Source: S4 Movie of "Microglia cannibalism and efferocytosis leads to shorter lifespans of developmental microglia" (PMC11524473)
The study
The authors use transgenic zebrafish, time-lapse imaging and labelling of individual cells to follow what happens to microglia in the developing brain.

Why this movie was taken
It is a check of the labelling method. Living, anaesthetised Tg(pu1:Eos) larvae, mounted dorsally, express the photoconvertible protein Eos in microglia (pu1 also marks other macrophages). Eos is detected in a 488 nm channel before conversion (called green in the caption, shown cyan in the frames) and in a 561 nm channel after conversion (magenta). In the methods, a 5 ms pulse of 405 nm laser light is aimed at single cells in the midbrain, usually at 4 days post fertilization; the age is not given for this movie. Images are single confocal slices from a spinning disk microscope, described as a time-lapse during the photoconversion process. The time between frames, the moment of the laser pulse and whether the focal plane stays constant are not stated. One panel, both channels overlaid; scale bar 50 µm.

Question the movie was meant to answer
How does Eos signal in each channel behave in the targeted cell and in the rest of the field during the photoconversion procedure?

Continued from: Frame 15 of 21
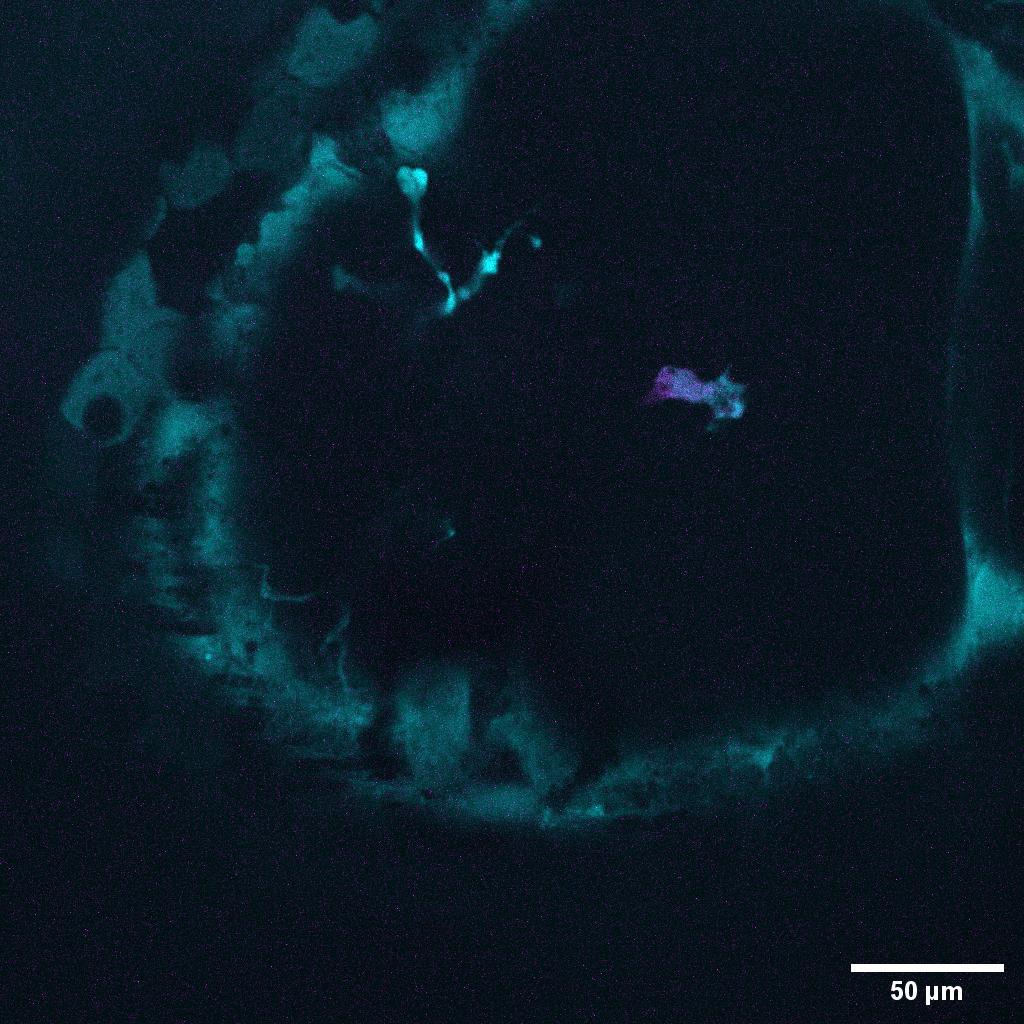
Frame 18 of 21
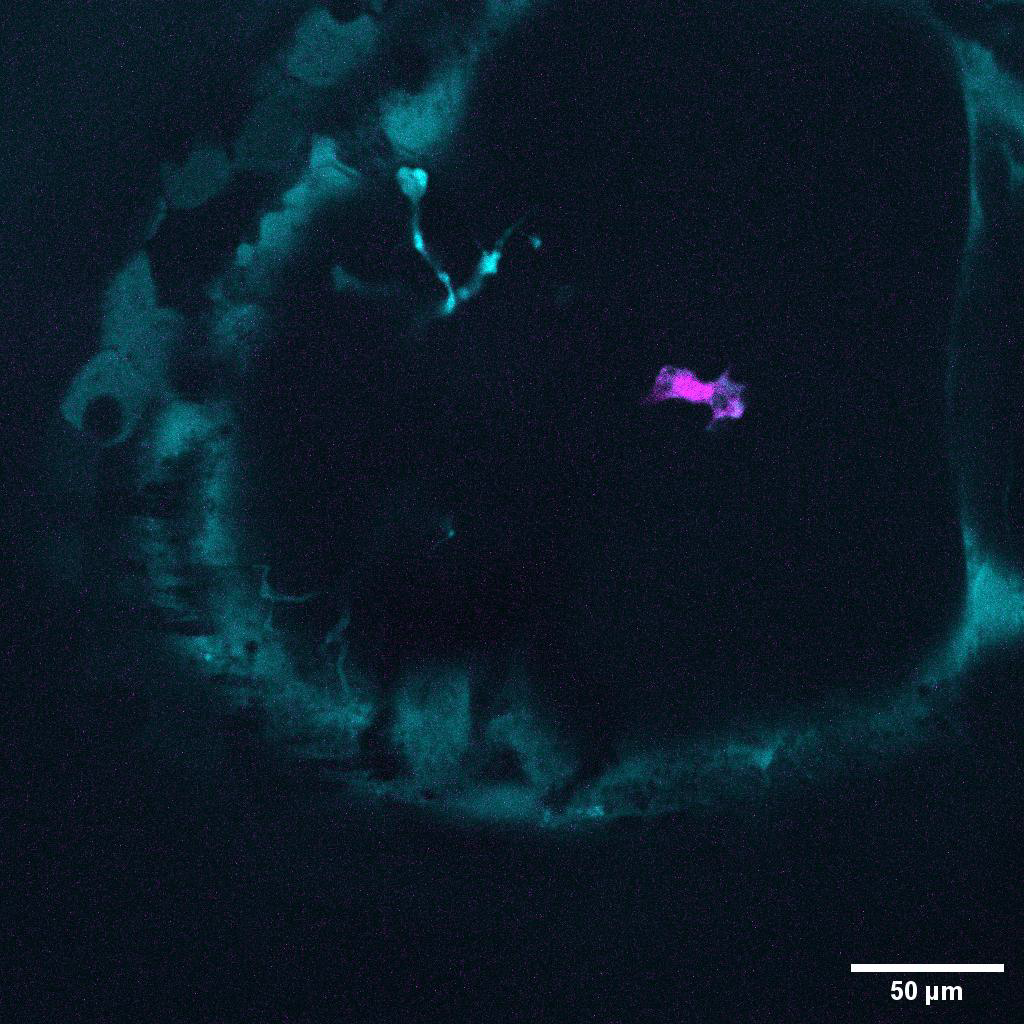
The likely microglia has very probably received a second 405 nm pulse between frames 17 and 18. Before that its Eos keeps redistributing: from frame 15 to 17, 561 nm signal in the pocketed end rises by about 40% as 488 nm signal there slips, while the tip holds its 561 nm signal and regains a little 488 nm signal. Converted and unconverted protein are probably still exchanging through shared cytoplasm, although a gradient remains, so exchange is slow or the frames are closely spaced.

At frame 18, 561 nm signal jumps within one frame, to about two and a half times its level over the cell and three times in mid-body. This sudden step fits new conversion rather than diffusion or protein synthesis, and the focus has probably moved from the tapering end to the cell's middle. Mid-body still keeps about half its original 488 nm signal and the pocketed end about 70%, so a mixed pool remains throughout, hidden in mid-body by the bright 561 nm overlay. The tip gains less, and holds little Eos in this slice.

The bright central zone, about 13 µm long, might include the nucleus, where Eos could be briefly retained, but no nuclear marker tests this.

The V-shaped cell, skin and rim gain no 561 nm signal, so labelling remains confined to the target, whose outline and points stay intact.

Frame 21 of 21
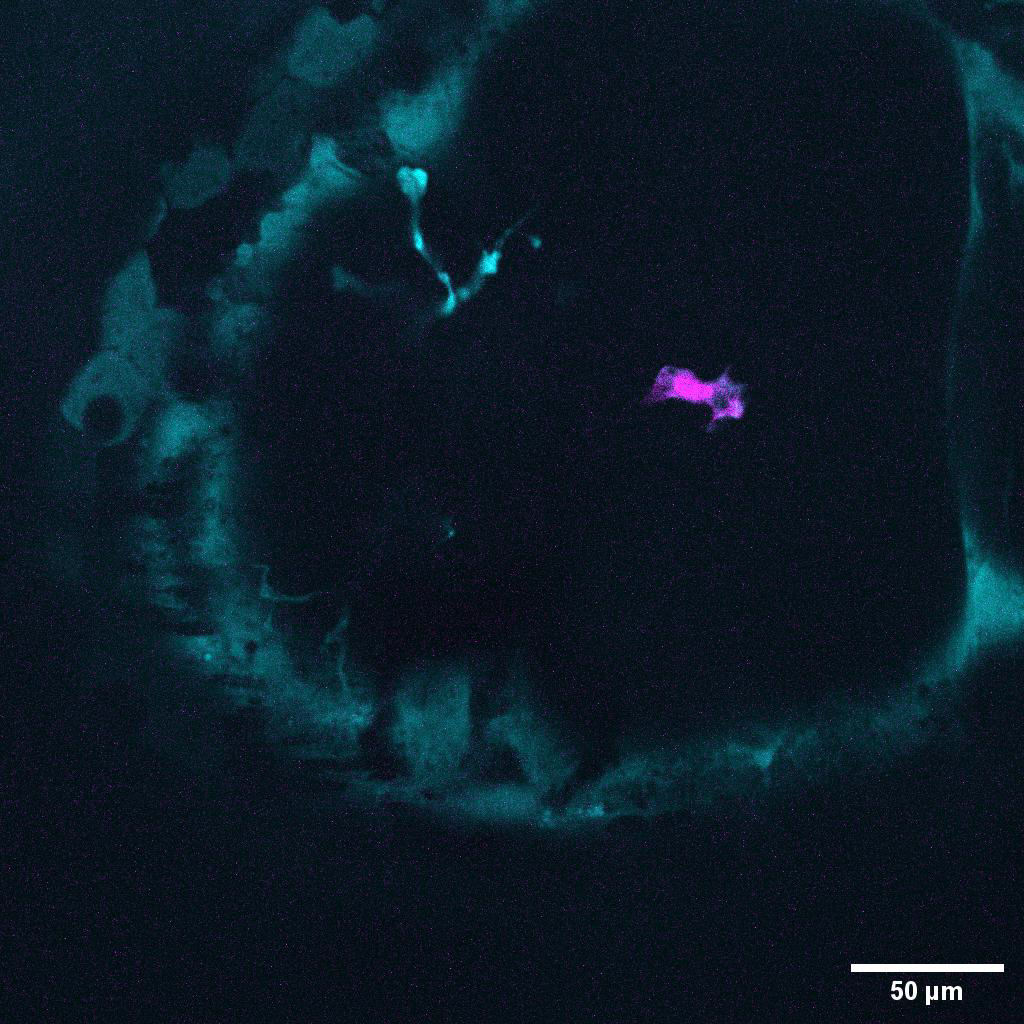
The target cell, probably a microglia, keeps its converted Eos, and its 561 nm signal creeps up by several percent across the whole body rather than jumping again. The gain is largest in the pocketed end, about 10%, against about 5% in mid-body, where the brightest parts have reached the display limit. Some protein converted in mid-body is probably diffusing outward, but mid-body loses no 561 nm signal, so this slice does not show a transfer. Exchange with parts of the cell above or below it, or small further conversion, could also add signal.

The central zone stays brightest. A laser footprint alone should fade as protein mixes, so its persistence modestly favours a thicker cell body or a nucleus holding Eos, but slow exchange or closely spaced frames could also explain it. About 60% of the cell's original 488 nm signal remains, roughly half even in the central zone, so much of the Eos is probably still unconverted.

The cell keeps its points and pockets, with no blebbing or retraction. The V-shaped cell, margin processes, skin and rim keep their 488 nm signal without a cell-shaped 561 nm gain. Within this slice, conversion therefore marks one cell selectively; the movie cannot show how long the label lasts or whether damage appears later.

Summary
Microglia are the brain's resident macrophages. Here they carry Eos, a protein whose emission violet light shifts irreversibly, so a focused pulse can mark one cell among its relatives. Through frame 13, Eos is unconverted throughout the field, apart from faint, local 561 nm tints that probably have another source. From frames 1 to 9, the labelled cells change together with skin and brain rim, probably because the focus moves through cells spread in three dimensions; frame 9 returns close to the level of frame 6. From then on the cells hold still.

At frame 14, one midbrain cell, probably a microglia, abruptly gains 561 nm signal at one end of its body. Through frame 17 the signal keeps rising in the opposite end, while at the first end it falls and 488 nm signal partly recovers, which fits diffusion through shared cytoplasm. A second jump at frame 18, strongest in mid-body, fits another pulse. By frame 21 the 561 nm signal has crept up a little across the whole cell, which keeps its points and pockets. Frame intervals are unknown, so no rates can be given.

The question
In the targeted cell, 561 nm signal rises in two steps (between frames 13 and 14, and between 17 and 18), while 488 nm signal falls, first mainly at the tapering end and then most in mid-body. About 60% of the cell's 488 nm signal remains at the end, roughly half in mid-body and 70% in the pocketed end, so conversion is incomplete everywhere. The V-shaped cell about 60 µm away, the margin processes, the skin and the rim keep their 488 nm signal and gain no cell-shaped 561 nm signal.

The movie answers the question clearly for this slice. Frames 9 to 13 give the baseline, and frames 14 to 21 the conversion. It does not test cells above or below the slice, closer neighbours, label lifetime or later damage.

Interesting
1. The target cell's body holds dark pockets, and in frame 4 its branches curve around a space about 8 µm across. These could be phagosomes or a phagocytic cup, or simply processes skirting unlabelled neurons. One pocket carries a faint 561 nm tint that recurs from frame 5 to 13, before any pulse is evident, perhaps autofluorescent contents. Confidence is moderate for vacuoles and low for engulfment. Labelling dying neurons and acidic compartments, with z-stacks over time and non-Eos siblings, would test this.

2. Converted Eos stays strongest in the central zone from frame 18 to 21, although it visibly redistributed after the first pulse. The nucleus may hold Eos, exchange between regions may be slow compared with the frame interval, or the cell may simply be thicker there. Confidence in any one cause is low. A nuclear marker and one calibrated pulse followed by timed volume imaging would separate them.

3. Flat polygonal cells, probably skin epithelium, give 488 nm signal. The reporter may be active outside macrophages, or the cells may be autofluorescent. I am fairly sure of the epithelial identity but not of the source. Imaging non-transgenic siblings and co-labelling keratinocytes would settle it; a test pulse on these cells would show whether their signal is convertible Eos.

